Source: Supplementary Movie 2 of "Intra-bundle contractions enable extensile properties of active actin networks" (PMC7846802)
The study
The authors rebuild a minimal cell cortex from purified proteins on a fluid supported lipid bilayer and test how non-muscle myosin II (NMMII) affects actin networks while they polymerize. No cells are present.

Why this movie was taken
It is the condition without myosin, for comparison with networks containing NMMII. His-tagged human VASP (carrying a Dictyostelium G-actin-binding site), a protein that can elongate and bundle actin filaments, is bound to Ni-NTA lipids in the bilayer and unbound VASP is washed off. Then 500 nM rabbit muscle actin, 10% labelled with Atto 488, is added with ATP and 0.4% methylcellulose, which keeps filaments near the surface but is too dilute to bundle actin by itself. Magenta shows labelled actin; VASP and the bilayer are not shown. Single panel, TIRF microscopy, 100x objective, one frame every 10 s; the printed clock is in seconds (10 to 600). Scale bar 5 µm.

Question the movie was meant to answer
Without myosin, how does the VASP-anchored actin network change over time, and where does new actin appear relative to the actin already there?

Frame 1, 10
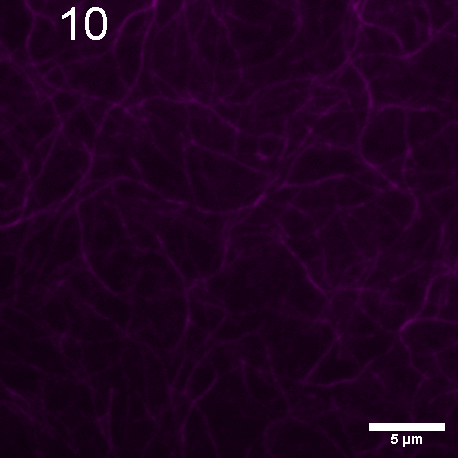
This system is a stripped-down cell cortex: actin polymerizing on a fluid lipid bilayer that carries VASP. In other work, VASP tetramers bind filament sides and barbed ends, pass actin monomers to the growing end and hold neighbouring filaments together; because their lipid anchors can diffuse, bound VASP should be able to gather along filaments. ATP-actin supplies the monomers, and methylcellulose crowds filaments down into the thin layer TIRF illuminates. With no myosin present, nothing can slide filaments actively, so any reorganization must come from polymerization, VASP binding, crowding and thermal motion. The movie therefore asks whether new actin adds onto existing bundles or fills the gaps between them.

Assembly is already well under way at this first time point, so the clock probably does not start at actin addition. Long, gently curved strands cross the membrane, and several thinner ones converge and run together into brighter stretches, as expected if VASP is zipping filaments into bundles. Faint, thin strands between them are probably single filaments or very small bundles. The labelled actin is still dim and the mesh open, with micrometre-wide gaps, so the network is sparse. The diffuse haze in the gaps may be unpolymerized or out-of-focus actin.

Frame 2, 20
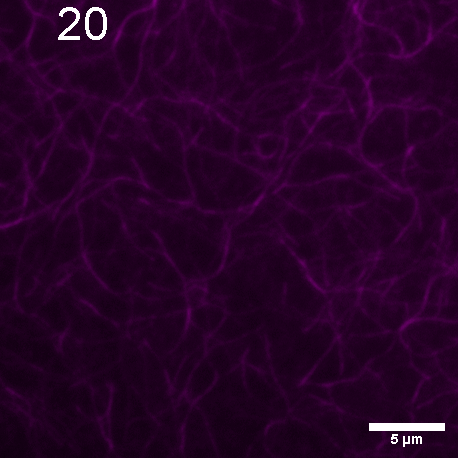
The network is growing mainly by adding actin to strands already present. Most long bundles keep their courses while their labelled actin brightens, and the larger gaps stay open, which fits VASP holding filaments together as they polymerize.

Some free ends also lengthen: a strand beside a long bundle and the two tips of a curved bundle each extend by roughly half to one micrometre. Bare barbed ends in 500 nM actin should add only about 0.1 µm in 10 s, so VASP may be speeding elongation, although filament ends settling into the illuminated layer would look similar.

A ring just over a micrometre wide becomes more complete, probably a flexible filament or thin bundle curling and sticking to itself. Actin also gathers at a strand crossing nearby, perhaps through VASP crosslinking. Neither change needs a motor. Background haze rises too, so part of the brightening could be optical, and one interval cannot establish a trend.

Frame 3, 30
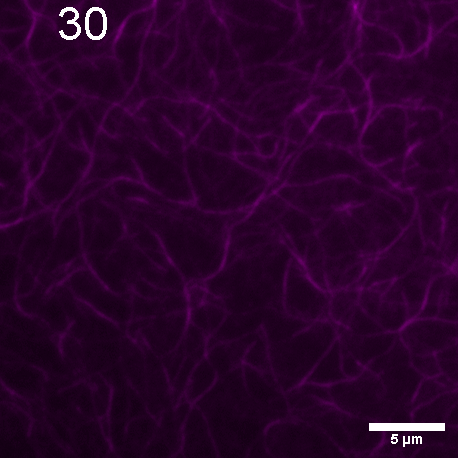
The network keeps its layout while actin is added along existing bundles and at their ends, and crossing filaments begin to consolidate. A loose crossing of faint strands inside one open mesh condenses into a short, brighter star, and an angled bundle above it brightens along its length. VASP zipping together filaments that thermal motion brings into contact would explain both without a motor.

Several ends lengthen: one bundle curving round the edge of this mesh gains about 1.4 µm and now reaches the tangle below, while a side tip extends by nearly 1 µm. A separate short strand in a nearby gap goes from roughly 1.5 to 3 µm. That is probably too fast for polymerization alone, so methylcellulose settling an already grown filament onto the membrane likely contributes.

The ring now opens on one side into a hook. Its closure is therefore still loose, and a thin filament wavering by thermal motion, or moving partly out of the illuminated layer, would be enough to open it; one frame cannot show whether the curl has come undone. Most larger gaps remain unfilled.

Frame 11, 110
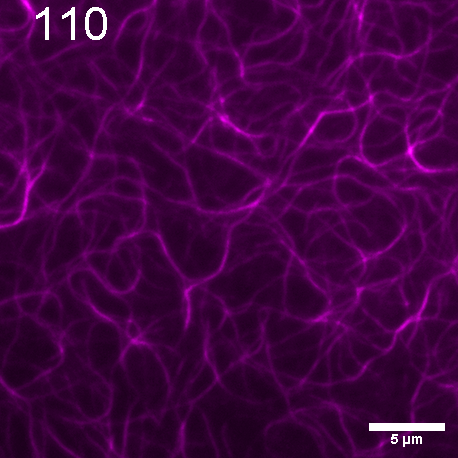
Polymerization and bundling now reshape the network as well as thickening it. Labelled actin rises progressively through the interval, and per unit area most strongly along established bundles and at their junctions. The loose tangle below the central mesh resolves into a sharp Y-shaped junction, as expected if VASP zips neighbouring filaments together.

The clearest growth runs along an existing bundle. From about clock 80 a bright end leaves the Y-junction and advances down its thin lower leg, covering about 2.5 µm by 110 at a steady pace near 60 nm/s, so the old bundle seems to act as a track for new filaments. Bare barbed ends should manage only about 12 nm/s, whereas surface-bound Dictyostelium VASP raised barbed-end growth roughly tenfold in other work (PMC4375888), so VASP-assisted elongation is the likeliest cause, although zipping of a loose filament would look similar.

Growing bundles also bend and meet others. One free end arches over, gaining nearly 2 µm by clock 50 to join a neighbouring strand, while another turns back into a U. The small star opens out: one arm lengthens to reach the strand above and others close a loop around it. The ring closes again and persists. Thin new strands cross some gaps, but several stay open.

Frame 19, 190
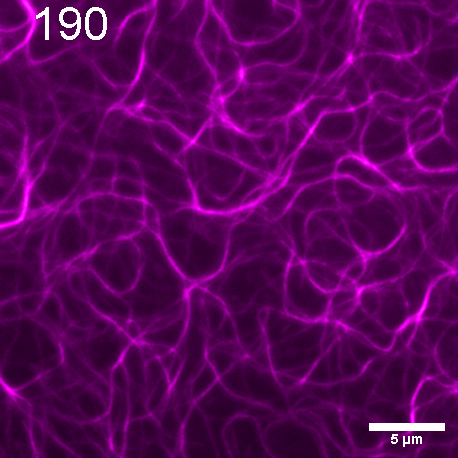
The network keeps thickening along its existing framework as actin brightens most on established bundles and at their junctions, gaining about twice as much per area there as in the gaps. The bright end on the Y-junction's lower leg continues along the thin bundle already lying there, at the same 60 nm/s or so, and reaches the strands below by about clock 140. The arc along the lower edge of the central mesh strengthens and fuses with the bundle rising on its left; about 2.5 µm of it brightens almost at once near clock 170, which fits capture of filaments better than growth from one tip.

Growth also starts paths in gaps: inside the central mesh a thin tip appears at clock 140, lengthens by about 3 µm over the next 50 s and turns into a U. Bare barbed ends would add only about 0.6 µm in that time. This free tip advances at roughly the pace of the bright end on the Y-junction's leg, so both are probably VASP-assisted elongation, one guided by a bundle and one not. Turning inside the mesh suggests a still-flexible strand, bent by crowding or contact.

The network also swaps partners: wavy strands left of the Y-junction straighten into one shared bundle. Bundling therefore remains changeable without myosin.

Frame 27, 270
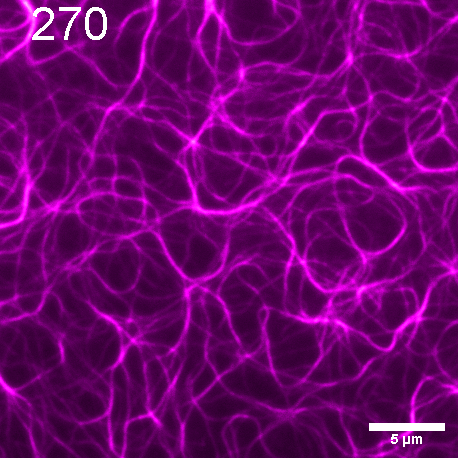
The network now becomes more interconnected: VASP probably gathers loose filaments into new bundles while polymerization keeps thickening old ones. Faint strands between the central mesh's lower arc and the tangle to its right consolidate into a bright bundle about 3 µm long. The brightening starts at the tangle end, mostly between clock 230 and 260, and moves toward the arc, so it has a direction. About 2 µm of the path brightens within 10 to 20 s, faster than the 60 nm/s or so of a growing tip, so zipping from the tangle along strands already there explains most of it, with elongation along them possibly adding to it.

Bundles also change partners. A straighter branch links the arc's upper right end to the neighbouring loop, while the old connection climbing away from that end looks looser. VASP crosslinks are probably reversible enough for filaments to reassort by thermal motion, without a motor.

Curved growth continues: the large rounded mesh on the right closes as its open side fills with labelled actin, and an arch emerges in the gap beside the Y-junction. Finer strands now subdivide several gaps, so new actin both reinforces bundles and fills spaces between them, though the brightest signal stays on the bundles.

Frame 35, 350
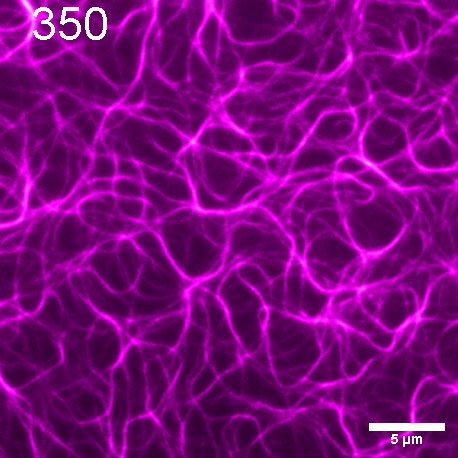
The bundles keep reinforcing and rerouting: actin accumulates on them while VASP crosslinks probably let filaments trade one neighbour for another. The central mesh's lower arc now runs smoothly into the bundle descending on its right: the brightening that had come up from the tangle covers the last stretch, faint at clock 270, by about 300 and then meets the arc. Its older link climbing to the upper right loses contrast with its surroundings and splays. The ordered advance fits zipping or growth that proceeds from one end along filaments already there, rather than capture scattered along the path, and neither needs a motor.

The arch beside the Y-junction brightens and its far limb now reaches the small loop below. Within the upper part of the large rounded mesh, a faint strand becomes a distinct hairpin, so bundles thin enough to bend sharply still exist. Toward the lower right, faint filaments consolidate into a bright strand.

Fine strands multiply in some gaps, but several meshes remain open, so actin still favours existing bundles, which gain about twice as much per area as the gaps.

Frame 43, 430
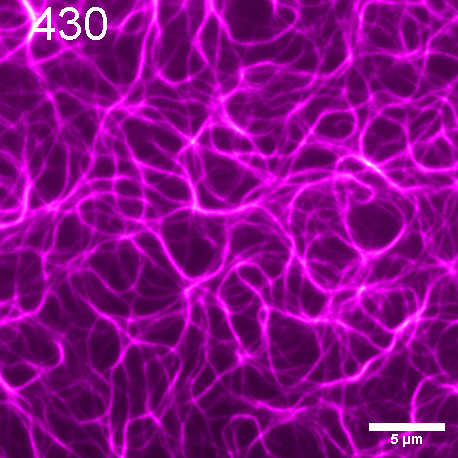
The network now changes mainly by filaments consolidating and trading neighbours, within a framework that largely holds its layout. Toward the lower right, the bright strand noted at clock 350 joins the bundle rising beyond it, mostly after clock 380, making one smooth bundle roughly 8 µm long, while the limb that had turned away from this path stops gaining actin. VASP probably zips together filaments already lying side by side, so the path can straighten without motor pulling.

Elsewhere, the smooth bundle descending from the central mesh's arc, which I took as reinforced, loosens: it no longer brightens, and strands splay out beside it until it stands out less, so reinforcement is not permanent. The curved bundle feeding the hairpin strengthens, and the short bundle beside it becomes one of the brightest stretches, probably by gathering more filaments. Near the top, a hanging strand closes into a U by meeting its neighbour.

Fine strands and haze also brighten, but many meshes stay open. With crosslinks this labile, VASP can both build bundles and let them reroute.

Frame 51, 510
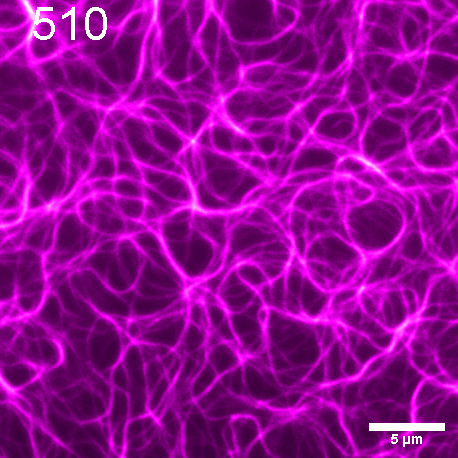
The network is close to settled in its main framework: most thick bundles and junctions hold their places, and the clearest changes now come from thin strands that cross or line the remaining gaps. Inside the central mesh, the weak, open-ended inner strand becomes a continuous arc that meets the mesh's right-hand side, narrowing the gap. It gains roughly 2 µm, nearly all of it by clock 460, where a bare barbed end would add about 0.4 µm in 30 s. That is close to the pace of the tip that crossed this mesh around clock 160, so VASP-assisted growth probably continues.

The upper rim of the large rounded mesh becomes more distinct, and faint, nearly parallel strands now cross its interior. Thin actin also subdivides the mesh below it. The bundle descending from the central arc splays slightly further into a fan, continuing its earlier loosening.

The strongest bundles, which gained most per area earlier, now gain no more than the gaps, although they remain the strongest concentrations. The slower rearrangement probably reflects more contacts and crosslinks constraining each bundle. Actin also accumulates at less than half its early rate, which could mean less free monomer, though a tip still moving this fast suggests monomer is not exhausted.

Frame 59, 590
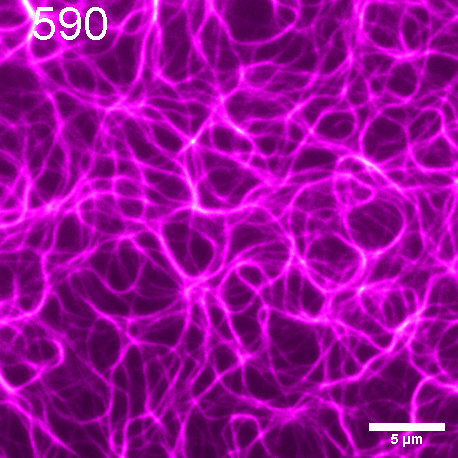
The network has nearly stopped changing its main layout, but actin is still being added at about the rate of the previous interval, now spread almost evenly between bundles, thin strands and gaps. Inside the central mesh, the inner arc and the older curved strand below it now nearly enclose a ring. Nearly parallel strands in the large rounded mesh become clearer while its rim hardly moves. These strands could be newly polymerized or settling filaments, too thin to deform the rim.

The main remodelling is in the mesh below the large rounded one, where loose strands on the right side draw together into one continuous curved wall, probably because VASP captures neighbouring filaments. The bundle descending from the central arc stays splayed; its main strand brightens only slightly, so its loosening has not reversed.

Over the whole movie, without myosin, actin gathers most densely along existing bundles, about twice as much per area as in the gaps until about clock 350, and in places bright ends run along them as if on tracks. Gaps and thin strands cover far more of the membrane, however, so together they take up most of the added signal. Bundles bend and change partners, but the network never contracts into isolated clusters.

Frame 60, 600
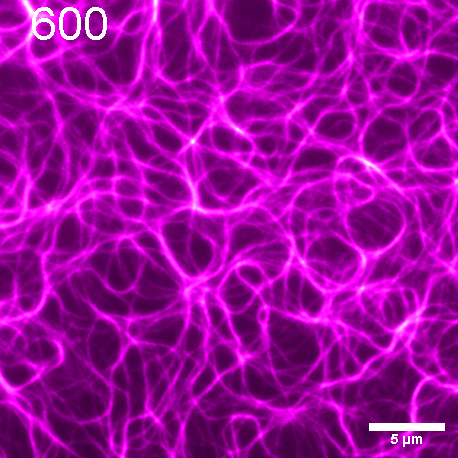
The network holds its layout through this last 10 s: the thick bundles, their junctions and the rims of the open meshes stay in place, including the inner curl of the central mesh and the parallel strands in the large rounded one. Only thin strands inside a few meshes shift or lose contrast, no more than thermal motion of single filaments or small bundles could produce. Because a bare barbed end should add only about 0.1 µm in this time, so short an interval cannot show that polymerization has ended, and the labelled actin is still rising slightly. The stability fits bundles now held by many VASP crosslinks and neighbour contacts.

One caution remains: with all actin carrying one label, brightening of a bundle could be new polymer or existing filaments joining it. The bright ends seen advancing steadily along bundles, at about the pace of a free tip in a gap, favour new polymer there, but most of the thickening cannot be assigned. What the movie does show is that, without myosin, VASP-anchored actin ends as a dense, connected mesh of curved bundles, with finer strands in the gaps and no overall contraction.

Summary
VASP on a fluid bilayer probably captures actin filaments, assists their elongation and zips neighbours into bundles, while methylcellulose holds them near the membrane. At clock 10 the actin was already a sparse, dim mesh of long strands. By 110 actin had brightened along many strands and at junctions, and others had bent, lengthened or met neighbours, so the early layout was only partly kept. Between 80 and 140 a bright end ran about 4 µm down the thin lower leg of the Y-junction at about 60 nm/s, using an existing bundle as a track. From 110 to 270 loose filaments consolidated into thick bundles, including the central mesh's lower arc, and some bundles swapped partners. From 270 to 510 fine strands subdivided gaps while a few bundles kept strengthening, loosening or rerouting. From 510 to 600 the framework barely moved, apart from a new curved wall below the large rounded mesh, yet actin kept accumulating. With no motor present, growth, thermal motion, crowding and reversible crosslinking are enough in principle to explain this remodelling. The actin ended as a dense, connected mesh that had not contracted into clusters.

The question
The movie answers the first half clearly: without myosin, the VASP-anchored network becomes denser, more bundled and more connected, then nearly stops rearranging, without overall contraction (10, 110, 270, 510, 600). For the second half, added actin appears most densely along existing bundles and at junctions, about twice as much per area as in the gaps until about 350, then almost evenly. Moving bright ends show actin extending alongside bundles already there (80 to 140). A free tip crossing a gap moved at a similar pace (140 to 190), about five times faster than bare barbed ends should grow, so both are probably VASP-assisted elongation. Fine strands in gaps take the rest, which is most of the total because gaps and thin strands cover most of the area, and some meshes stay open. Because all labelled actin carries one dye, the general thickening cannot be divided between new polymer, older filaments joining a bundle and filaments settling into the TIRF layer. Adding a second actin colour midway would show this directly.

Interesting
First, bundles form closed loops about 3-4 µm across, such as the large rounded mesh, whose rim stays nearly fixed from 510 to 600. Filaments may have been bundled while bent, so that crosslinks trap the curvature. The loops are clear; the cause is a guess. Varying VASP density, or cutting the rim with a laser and watching for straightening, would test it.

Second, the Y-junction, with three main arms at 110, becomes a hub where many fine strands meet by 510, without a motor. It is also where the clearest bright end sets out along an old bundle. VASP might concentrate there, or strands may simply be captured. I am confident of the shape and the moving end, not the mechanism. Labelled VASP and single-filament polarity imaging would help.

Third, rearrangement slows while the network becomes crowded, and actin accumulates at less than half its early rate but does not stop. Crosslinking may jam the network, or monomer may run low, although a thin tip near 450 still advanced at about the early pace. I am fairly sure of the slowing only. Adding fresh monomer late, and measuring VASP and actin turnover by photobleaching, could separate these.

